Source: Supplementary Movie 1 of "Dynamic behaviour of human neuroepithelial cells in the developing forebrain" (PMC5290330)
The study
The authors use live imaging to study progenitor cells in first-trimester human forebrain tissue and in organoids grown from human stem cells.

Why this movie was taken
It gives an overview of the early neuroepithelium in a densely labelled living slice at gestational week 9. Slices were 250 µm thick, cultured and infected with a CMV-GFP adenovirus, so infected cells are green throughout, including their processes; GFP marks no particular cell type or cell-cycle stage. One panel, labelled basal (top, towards the basal lamina) and apical (bottom, the luminal or ventricular side). The methods describe confocal maximum projections (40x air objective, 5-10 µm z steps), one every 4-6 min, with the stack repositioned every 8-10 h, so jumps in the view may not be biological. The exact interval and total duration of this movie are not stated and no clock is visible. Scale bar 30 µm.

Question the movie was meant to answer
What do the labelled cells, their cell bodies and their processes do over time, and where in the tissue?

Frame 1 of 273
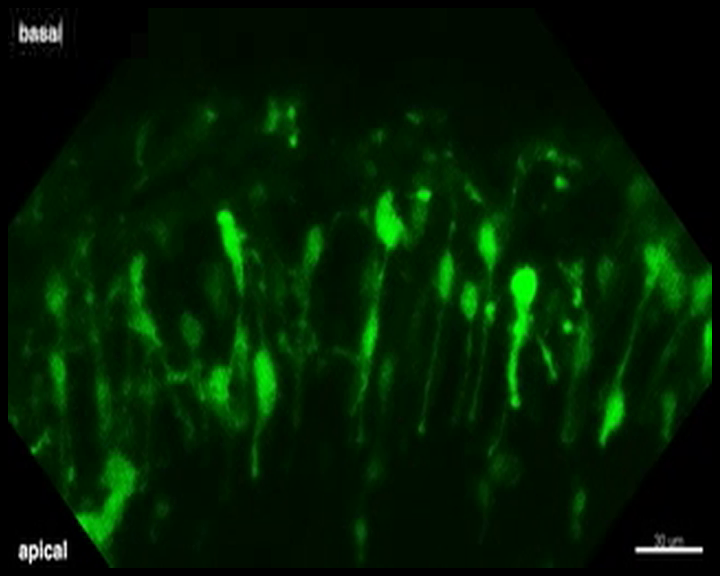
This is the wall of the early human forebrain, a pseudostratified neuroepithelium whose progenitors build the cortex. In the vertebrate neuroepithelium generally, each progenitor spans from the ventricle to the basal lamina: an apical endfoot is held by adherens junctions, a thin basal process reaches the other side, and the nucleus travels between them with the cell cycle. It typically replicates DNA basally and descends to divide at the ventricle. By week 9, newborn neurons and basal progenitors may also be leaving this scaffold. The time-lapse asks which of these behaviours the labelled cells perform, and at what depth.

At the start, the infected cells are strongly polarised along the apicobasal axis. Most have spindle-shaped bodies staggered across several depths, as expected if their nuclei are at different phases of migration, with thin processes running toward the ventricle. Fewer basal processes can be followed, and some short or bent ones lie nearer the basal side; fibres may simply leave the imaged volume. One bright cell has a rounded body on a thick, apically directed process ending in a small swelling. It could be a progenitor, perhaps preparing to divide, or a cell with a retracting process. GFP only reveals shape, so identity and direction of movement must come from later frames.

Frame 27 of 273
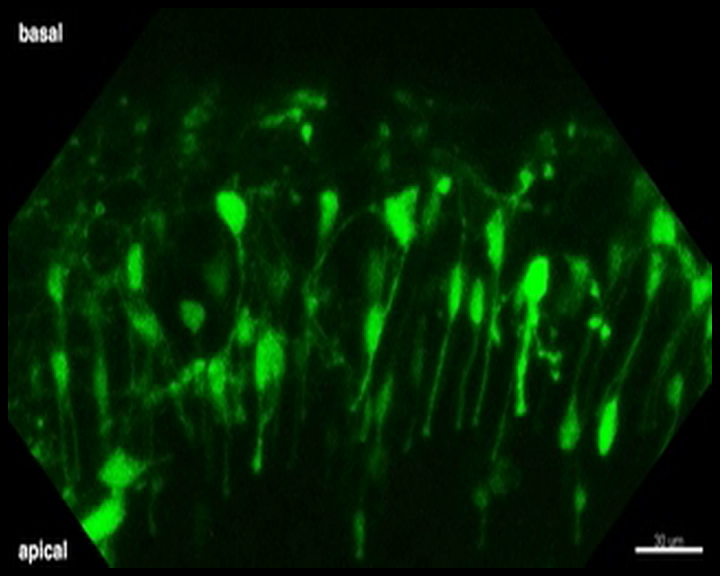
Cell bodies are now moving along fixed processes, as in interkinetic nuclear migration, though soma translocation by a departing neuron would look similar. The clearest apical mover lies toward the ventricle, beside a brighter spindle cell: its soma slides about 30 µm apically within the first dozen or so frames and gathers into a compact body near the process tips, with a thin fibre left basal to it. This fits a nucleus completing its premitotic descent. In the more basal row, a long body shortens into a compact pear, drawing its bulk about 10 µm basally while leaving a thin apical process behind.

Many apical processes keep their tips at nearly the same depth, so these cells move their contents without withdrawing the process. The bright cell with the thick process neither divides nor retracts, which weakens both earlier suggestions; its body becomes angular, then oval, while beaded branches remodel beside its process, possibly belonging to a neighbour. The spindle neighbour of the descending cell turns dumbbell-shaped for about two frames late on, then is a single spindle again, so a division is possible but its daughters are not resolved. More fine fibres are visible, probably through GFP accumulation rather than widespread outgrowth.

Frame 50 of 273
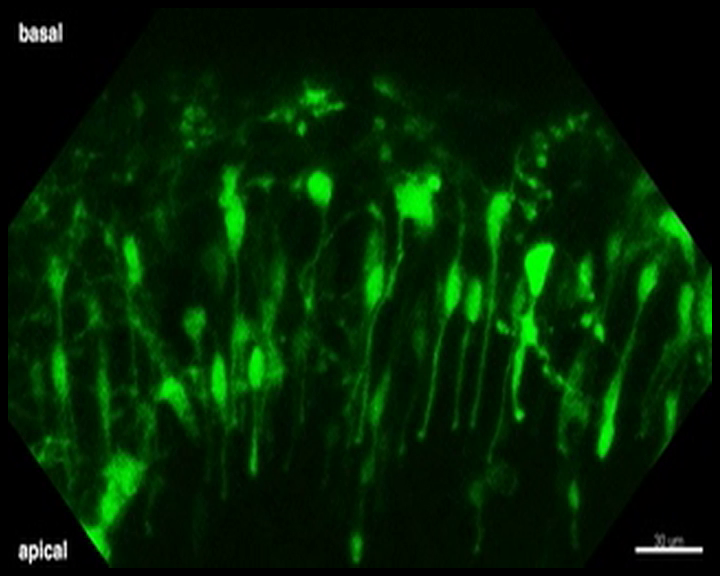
A progenitor near the ventricle gives a clear probable division, and its fibre disappears while it does so. The soma that had just completed its descent swells, then within one or two frames becomes a smooth sphere about 14 µm across at the depth of the apical process tips. One frame later it is two touching lobes lying nearly side by side along the ventricle, which then tilt and re-elongate basally. This fits mitotic rounding, cleavage roughly perpendicular to the ventricular surface and daughters re-extending, though GFP shows no chromosomes and the daughters become an irregular, netted mass that cannot be followed. The thin basal fibre fades as the cell rounds and is traceable again a few frames later, so it may have been withdrawn or merely emptied.

At the basal side, several cells keep shifting their bodies while their apical processes stay extended. Two somata advance basally by roughly 7-11 µm: one rounds up, the other becomes club-shaped above a long process. This fits the basal phase of interkinetic migration, though neuronal translocation is not excluded. The pear-shaped cell narrows and sends a lobe basally, while another soma broadens into an irregular, lobed body.

The bright cell's process thickens into a branch point, and a beaded side branch lengthens toward the ventricle while its swollen tip stays put. Its continuity with the process makes a branch of this cell likely, but overlap remains possible.

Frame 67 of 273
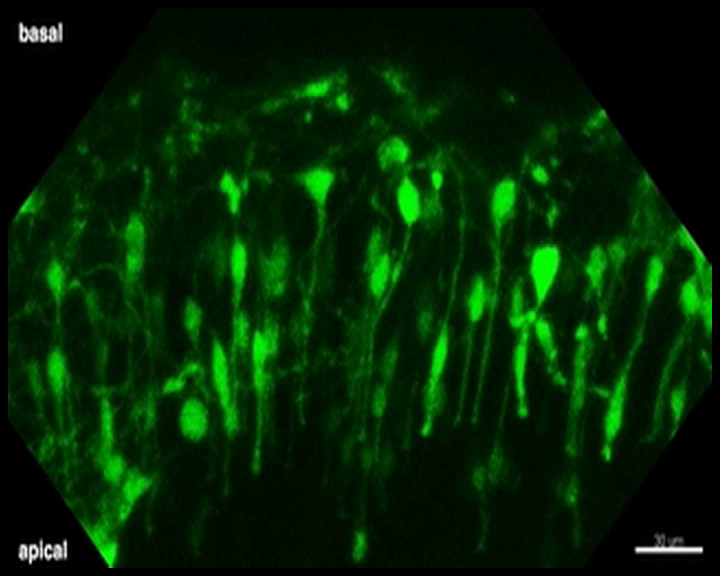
A soma now makes a fast apical descent of the kind expected in interkinetic nuclear migration. A mid-depth spindle cell holds its place for most of the interval, then stretches and drops its bulk about 20 µm along its existing process within about five frames, toward the stationary tip, while its neighbour stays put. Elsewhere this is the G2 movement that brings nuclei to the ventricle for mitosis; dynein pathways are implicated in the rodent cortex (PMC11659106), whereas actomyosin is the main driver in zebrafish retina (PMC2791877). GFP cannot confirm phase or motor here. The former pear-shaped cell also moves its main body apically by about 15 µm, leaving a small basal lobe.

The irregular basal soma resolves late into an oval body, which keeps the apical process, and a paler round body basal to it. Overlapping cells moving apart seems likelier than division, since no clear mitotic rounding preceded it. Deeper, a wedge-shaped soma becomes a sphere in a single early frame and stays round for the rest of the interval, about 16 frames. It could be a cell held in mitosis or a stressed one, but it does not divide.

The bright cell's branch-point swelling slides into the side branch, so a neighbour's ownership is plausible again.

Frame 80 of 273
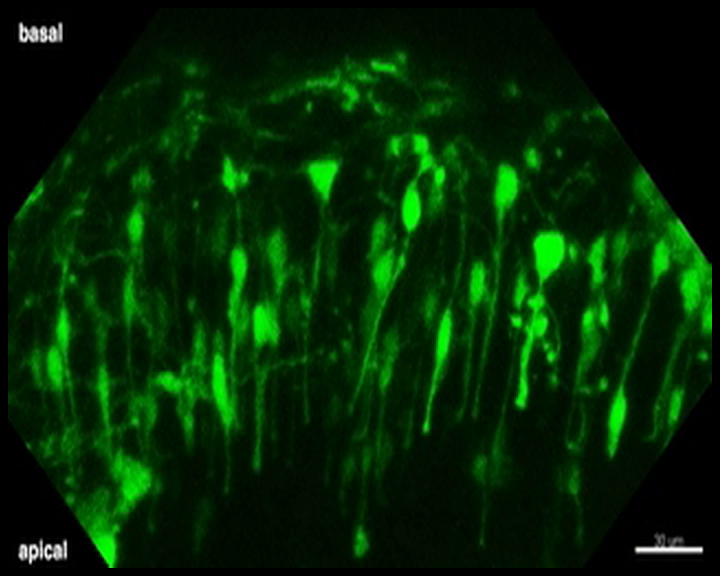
Somata keep travelling both ways along their processes, as expected of nuclei migrating out of phase. Near one flank of the slice, a basal-side soma holds its depth, then drops about 15-20 µm apically late in the interval, almost reaching the labelled soma below. Elsewhere, a long soma gathers into a compact, blocky body about 8 µm more basal, while its apical process stays extended. A spindle cell closer to the ventricle also draws its bulk basally with its tip held. The movement is still uncoupled from process retraction.

The sphere seen earlier stays round for only about two more frames, then re-elongates into a single tapered body pointing basally and dims, without a visible split. Such long rounding without cleavage suggests a stalled or stressed cell, although a division along the viewing axis could hide one daughter behind the other.

The pale basal sphere hollows into a ring, then breaks into lobes on a thin neck from the oval cell. I therefore revise the separating-cells reading: it was probably that cell's swollen or curled basal process.

The bright cell broadens without dividing, while the beaded side branch shortens and thins, more consistent with retraction than stable outgrowth.

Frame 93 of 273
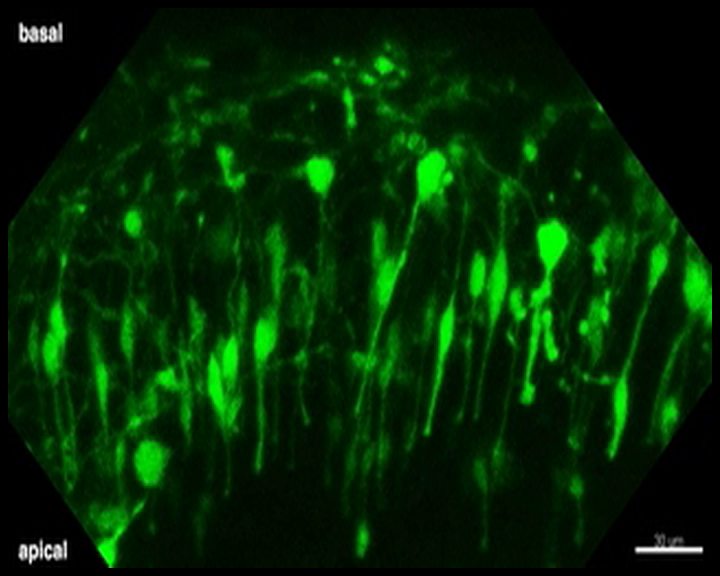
Nuclei appear to move in both directions at once, now with two fast apical descents. One basal-row soma stretches, then drops about 30 µm early in the interval and stops mid-depth; a thin basal fibre stays visible behind it and the apical tip holds. Another soma makes a similar drop to sit beside a spindle-shaped neighbour. Such short, directed runs fit G2 interkinetic migration, and the persistent basal fibre makes a bipolar progenitor more likely than a retracting cell.

Meanwhile, the oval cell pours its body basally through the neck, travelling about 15 µm before rounding up, with its long apical process still extended. Neuronal translocation remains possible. The hollow bodies stay behind as small rings, perhaps blebs or process remnants.

Nearer the ventricle, an irregular cell becomes a large sphere in the last two frames, possibly rounding for mitosis, but no daughters appear. The bright cell's side branch thickens into a blunt finger, so my retraction reading was premature.

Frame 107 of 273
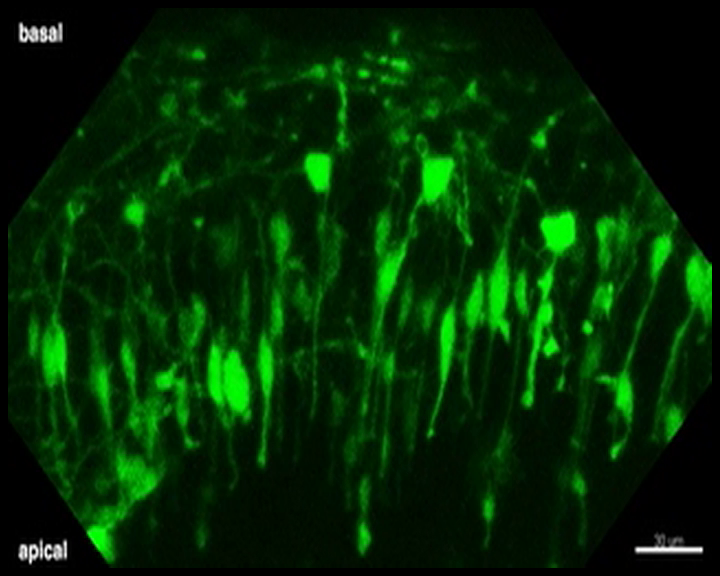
A second probable division follows near the ventricle, in the large cell that had just rounded. Within the first frame it pinches into two touching lobes, then within a few frames gives way to an irregular, fainter mass. Rounding followed by splitting fits mitosis and daughters re-elongating. Fragmentation or overlapping cells remain possible, since two daughters cannot be followed afterwards.

Beside the oval basal cell, a small lobe thins late on into a beaded process whose bulb-tipped end advances about 20 µm toward the ventricle. The lobe's loss as the process lengthens suggests that cell material moves into it, but its owner is unclear. The three brightest basal somata hold depth and become blocky or flat-topped, so their basal shifts have paused while long apical processes persist.

Deeper, a compact soma abruptly lengthens mid-interval and shifts its bulk about 10 µm apically, and one of two neighbouring somata broadens late as it drops a little, both consistent with continued apical nuclear migration. The bright cell's blunt finger shrinks to a small angular remnant, so this branch is remodelling rather than becoming stable.

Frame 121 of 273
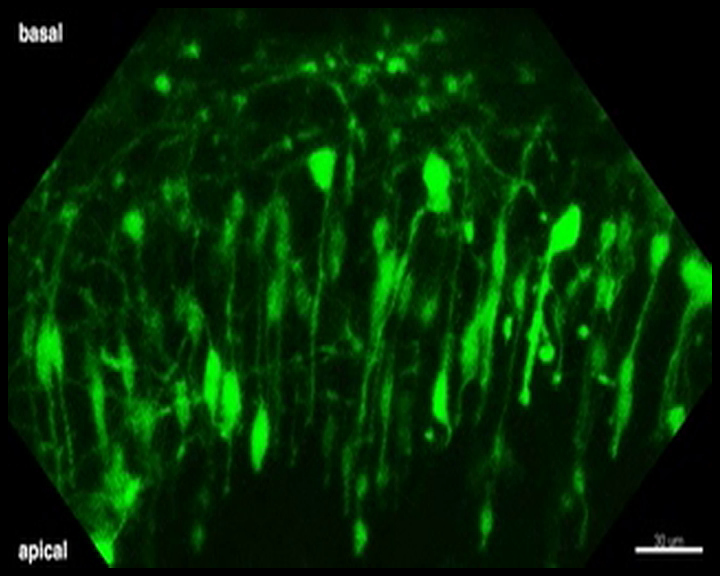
A progenitor now completes apical migration and a probable division, and it loses its basal fibre on the way. A mid-depth spindle cell first swells in place, filling a thick basal process. Within about three frames the body drops nearly 40 µm to the depth of its neighbours' apical tips and becomes a smooth sphere, and the basal process vanishes as the descent begins. The sphere soon turns two-lobed, stretches basally and resolves into two closely apposed, elongated bodies, from which a thick process again reaches basally along much the same route some six to eight frames after the loss. This fits G2 descent, retraction of the basal process at mitosis and regrowth by a daughter, but a strand too thin to see could have emptied and refilled, GFP shows no chromosomes, and an overlapping cell could contribute to the fork.

The soma that broadened earlier also rounds for about four frames, then narrows again beside its neighbour; two new daughters cannot be resolved. Two other spindle cells slide their bodies apically by about 15-20 µm, more gradually, until they sit close to their process tips.

The bright basal somata hold depth. The bulb-tipped process gathers into lobes and then shrinks to a bead, so its earlier advance was transient remodelling rather than lasting outgrowth.

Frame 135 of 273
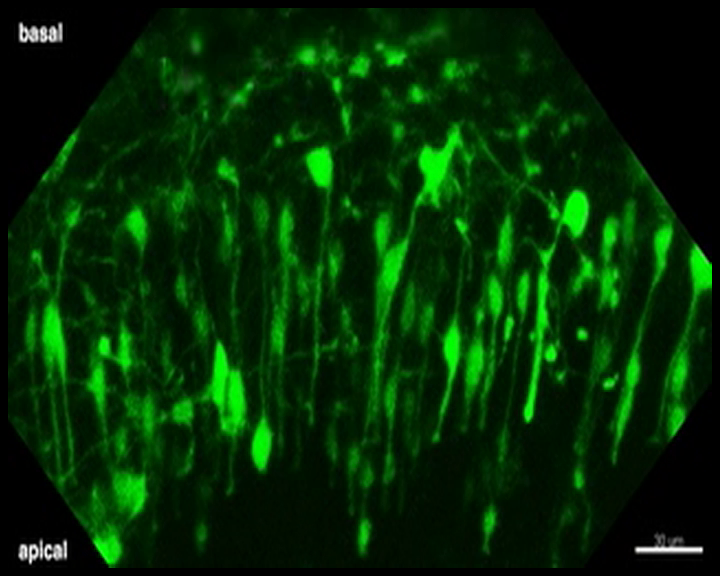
Basal soma movement now dominates, including what looks like a nucleus leaving the ventricular side. A body near its process tip moves about 15 µm basally, mainly early in the interval, while its hooked apical process straightens and its tip stays near the same depth. This fits the return leg of interkinetic migration, though GFP cannot show whether the cell has divided.

The bright cell changes late: its body draws in from the thick process, moves about 8 µm basally and sideways and rounds up on a thin neck, leaving a branch point below. Its process tip creeps apically, so this is not whole-process retraction. Rounding could precede mitosis, but no split follows. The oval basal cell becomes lobed, sprouts short projections, then extends a thick basal protrusion while keeping its long apical process, perhaps exploring a new route.

The elongated group near the probable daughters resolves into at least three spindle bodies. A labelled neighbour already lay there before the rounding, so three bodies are what two daughters beside it would give; the neighbour probably contributed to the fork, and the daughters cannot be told apart with confidence.

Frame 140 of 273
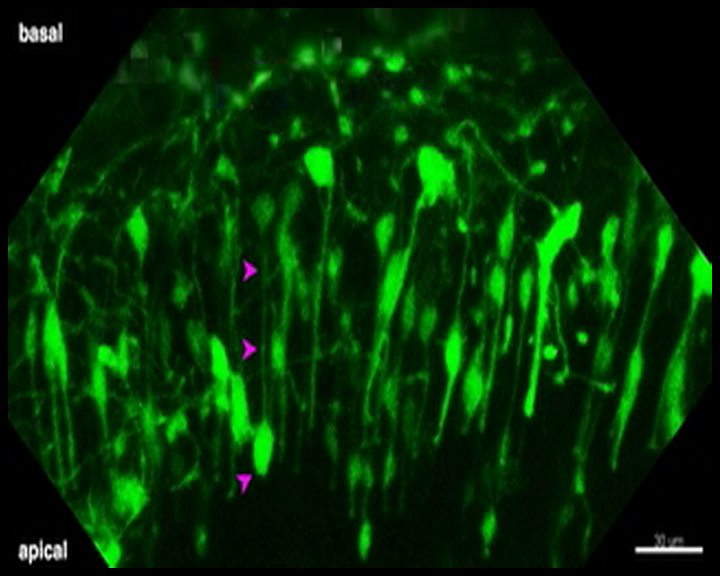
The bright cell pours its rounded body back toward its process, so the previous basal shift was reversible and was probably not mitotic rounding. The body leans for a few frames, becomes a wedge at the neck, then abruptly fills the neck and branch point, moving its bulk about 10 µm apically while the process tip holds. This suggests a nucleus being squeezed through a constriction by cytoskeletal forces, though GFP fills the whole cell and cannot separate nucleus from cytoplasm.

The oval basal cell withdraws its new basal protrusion within about three frames and becomes compact, keeping its long apical process. The protrusion was therefore a brief probe or redistribution of cytoplasm, not a committed route.

The authors' new arrowheads appear to follow the soma nearest the ventricle and a faint fibre running basally from it. If continuous, this is a bipolar progenitor near the end of its apical migration. It becomes blunter but neither rounds fully nor divides.

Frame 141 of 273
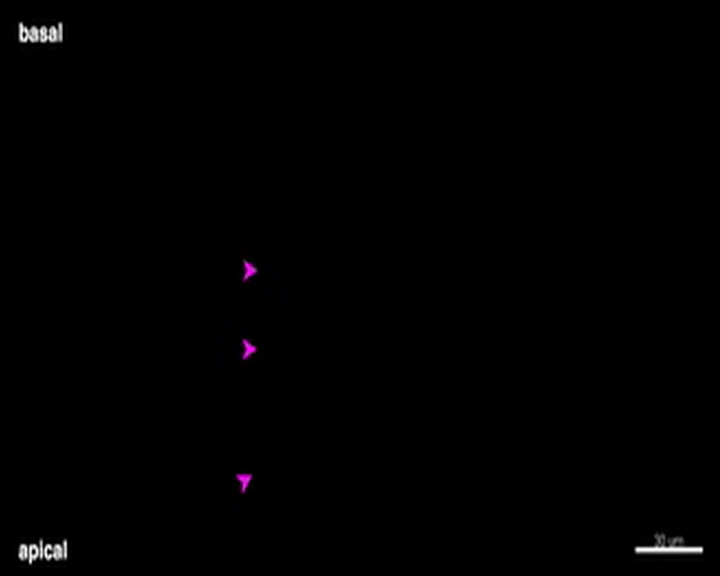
The tissue gives no readable biology in this frame: GFP disappears from every cell body and process at once, even when brightened, while the labels and arrowheads remain. The cells cannot have done this themselves. GFP is a stable protein, and death or membrane rupture would empty cells one by one and leave debris, so this is almost certainly a blank image in the recording, perhaps where the stack was repositioned.

It matters for what follows, because the time hidden by the gap is unknown. The arrowed soma was last seen compact and close to the ventricle, with a faint fibre running basally, and had neither rounded fully nor divided. If it is a progenitor in G2, it could probably round up and divide unseen if the gap is long. Any sudden shift in depth or shape when the signal returns therefore cannot by itself be read as fast nuclear migration, and cell identities will need re-matching by their processes and neighbours.

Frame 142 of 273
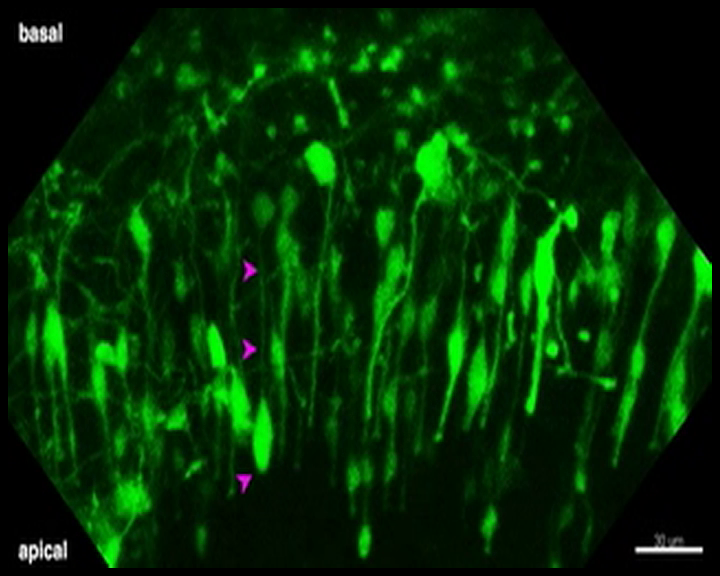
The tissue is alive and organised as before: GFP returns in cell bodies and fine processes together, which confirms that the blank was a recording gap rather than a cell response. The basal somata, their long apical processes and the staggered spindle cells are still recognisable, and the pattern across the blank differs about as much as in frames four apart, so the hidden time was probably short.

The arrowed soma is still a tapered spindle close to the apical process tips, with a faint fibre basal to it. It has therefore neither rounded up nor visibly divided during the gap, and remains a candidate progenitor late in its apical migration.

The bright cell has carried its apical shift further across the gap: most of its body now lies in the thick process below the neck, with only a small bulb left basally. The thin, bent branch beside it ends in a swollen tip, but its ownership remains uncertain. The speed of this shift cannot be timed across the interval.

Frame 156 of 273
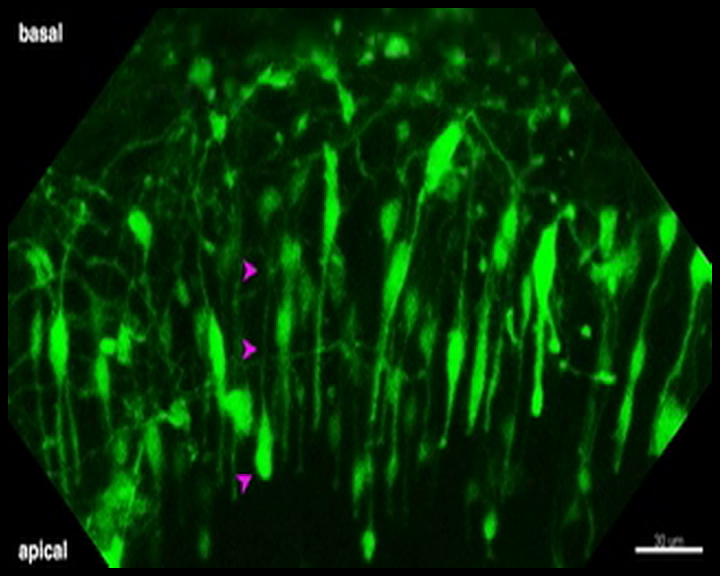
Two progenitors probably reach mitosis near the ventricle, and they differ in how tightly it is tied to a descent. The arrowed soma, already beside the apical process tips, rounds into a smooth sphere for about three frames, briefly tilts into a two-lobed outline, then narrows again; two daughters cannot be separated. The faint fibre basal to it stays traceable throughout, so if it belongs to this cell the basal process is kept during rounding, unlike in the earlier dividing cells. A spindle cell below the bright cell swells, drops only about 10 µm, becomes a sphere and then two stacked round lobes within a few frames, then lengthens basally and thins. This fits mitotic rounding, cleavage and re-elongation, although daughters cannot be followed and GFP cannot show chromosomes.

Farther from the ventricle, a compact basal soma holds its place, then stretches apically into a slender spindle, its bulk shifting roughly 10 µm along the existing process. The oval basal cell loses its lobes and tapers into a thin basal fibre, so its shape is reversible and a bipolar progenitor remains plausible. A soma at the tissue flank descends late and rounds up against the edge of the view, its basal fibre still visible, without a split.

The bright cell does not divide; its basal bulb shrinks. Beside it, a bead gains a stalk from its body while the bent branch's upper part fades.

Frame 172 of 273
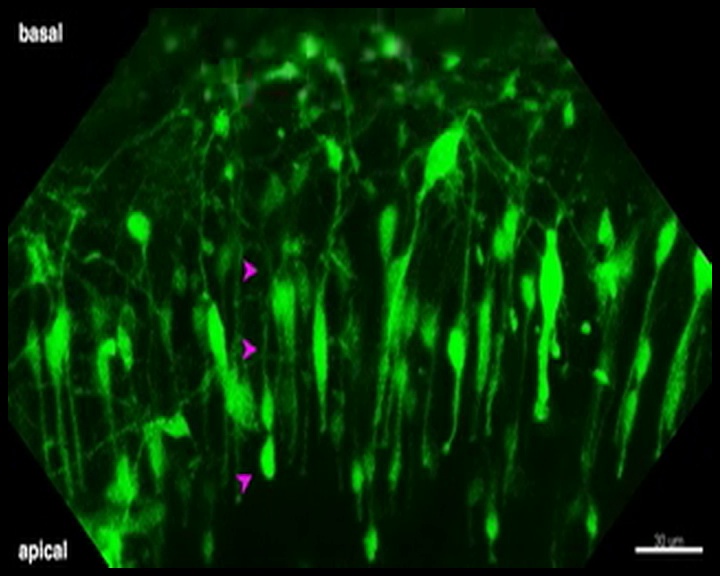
A progenitor makes the longest apical nuclear run so far, and the arrowed cell now looks like a completed division. The basal soma that was stretching earlier drops about 30 µm within the first three frames, then creeps on to a total of roughly 45 µm. It leaves a small basal swelling joined by a thin fibre and does not reach the ventricle or round up. The quick start and intact scaffold fit G2 interkinetic migration in a bipolar cell.

The arrowed spindle pinches about midway and resolves into two stacked bodies, one near the apical tips and one about 15 µm more basal, with the faint fibre rising from the upper one. After the earlier rounding, these are probably daughters, the upper moving basally. Overlap of another soma in projection cannot be excluded.

At the flank, a broad body re-elongates basally, consistent with return migration. The bright cell's basal bulb is drawn into a short neck and its process tip swells late, so its contents stay apically shifted without division.

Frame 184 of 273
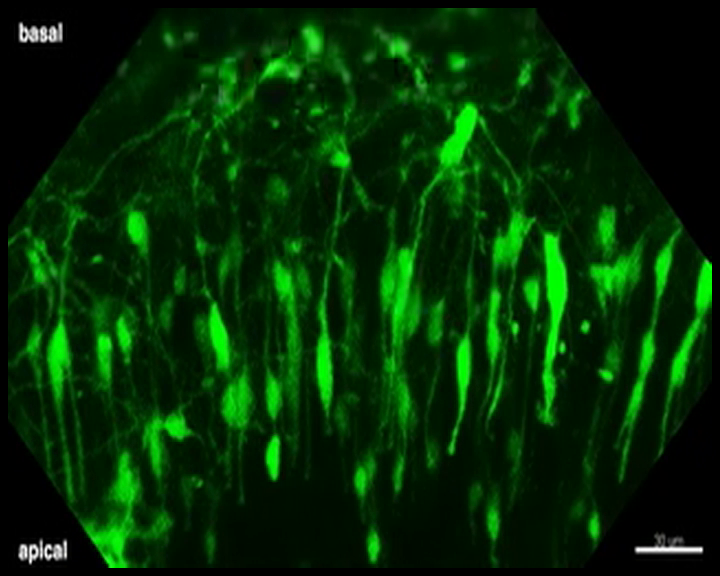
Apical and basal soma movements continue side by side along intact processes. The oval basal cell now squeezes its body steadily into its thick basal process, moving about 8 µm along it and becoming a narrow rod, while its long apical process stays extended. This resembles nucleokinesis; a bipolar progenitor or a translocating neuron could do the same.

The long-run cell creeps roughly another 5 µm apically, and its basal swelling shrinks to a bead on the connecting fibre, so its nucleus is probably still descending, now slowly. Beside the oval cell's apical process, one soma widens briefly at mid-interval without splitting, and another holds its depth and then drops about 15 µm late, the abrupt start seen in earlier G2-like runs.

The arrowed pair stays resolved: the lower body remains near the apical tips while the upper shifts a few micrometres basally. This supports the daughter reading, though overlap is still possible. A neighbouring irregular soma rounds up late, without splitting. The bright cell's basal neck fills into a blunt top, again without division.

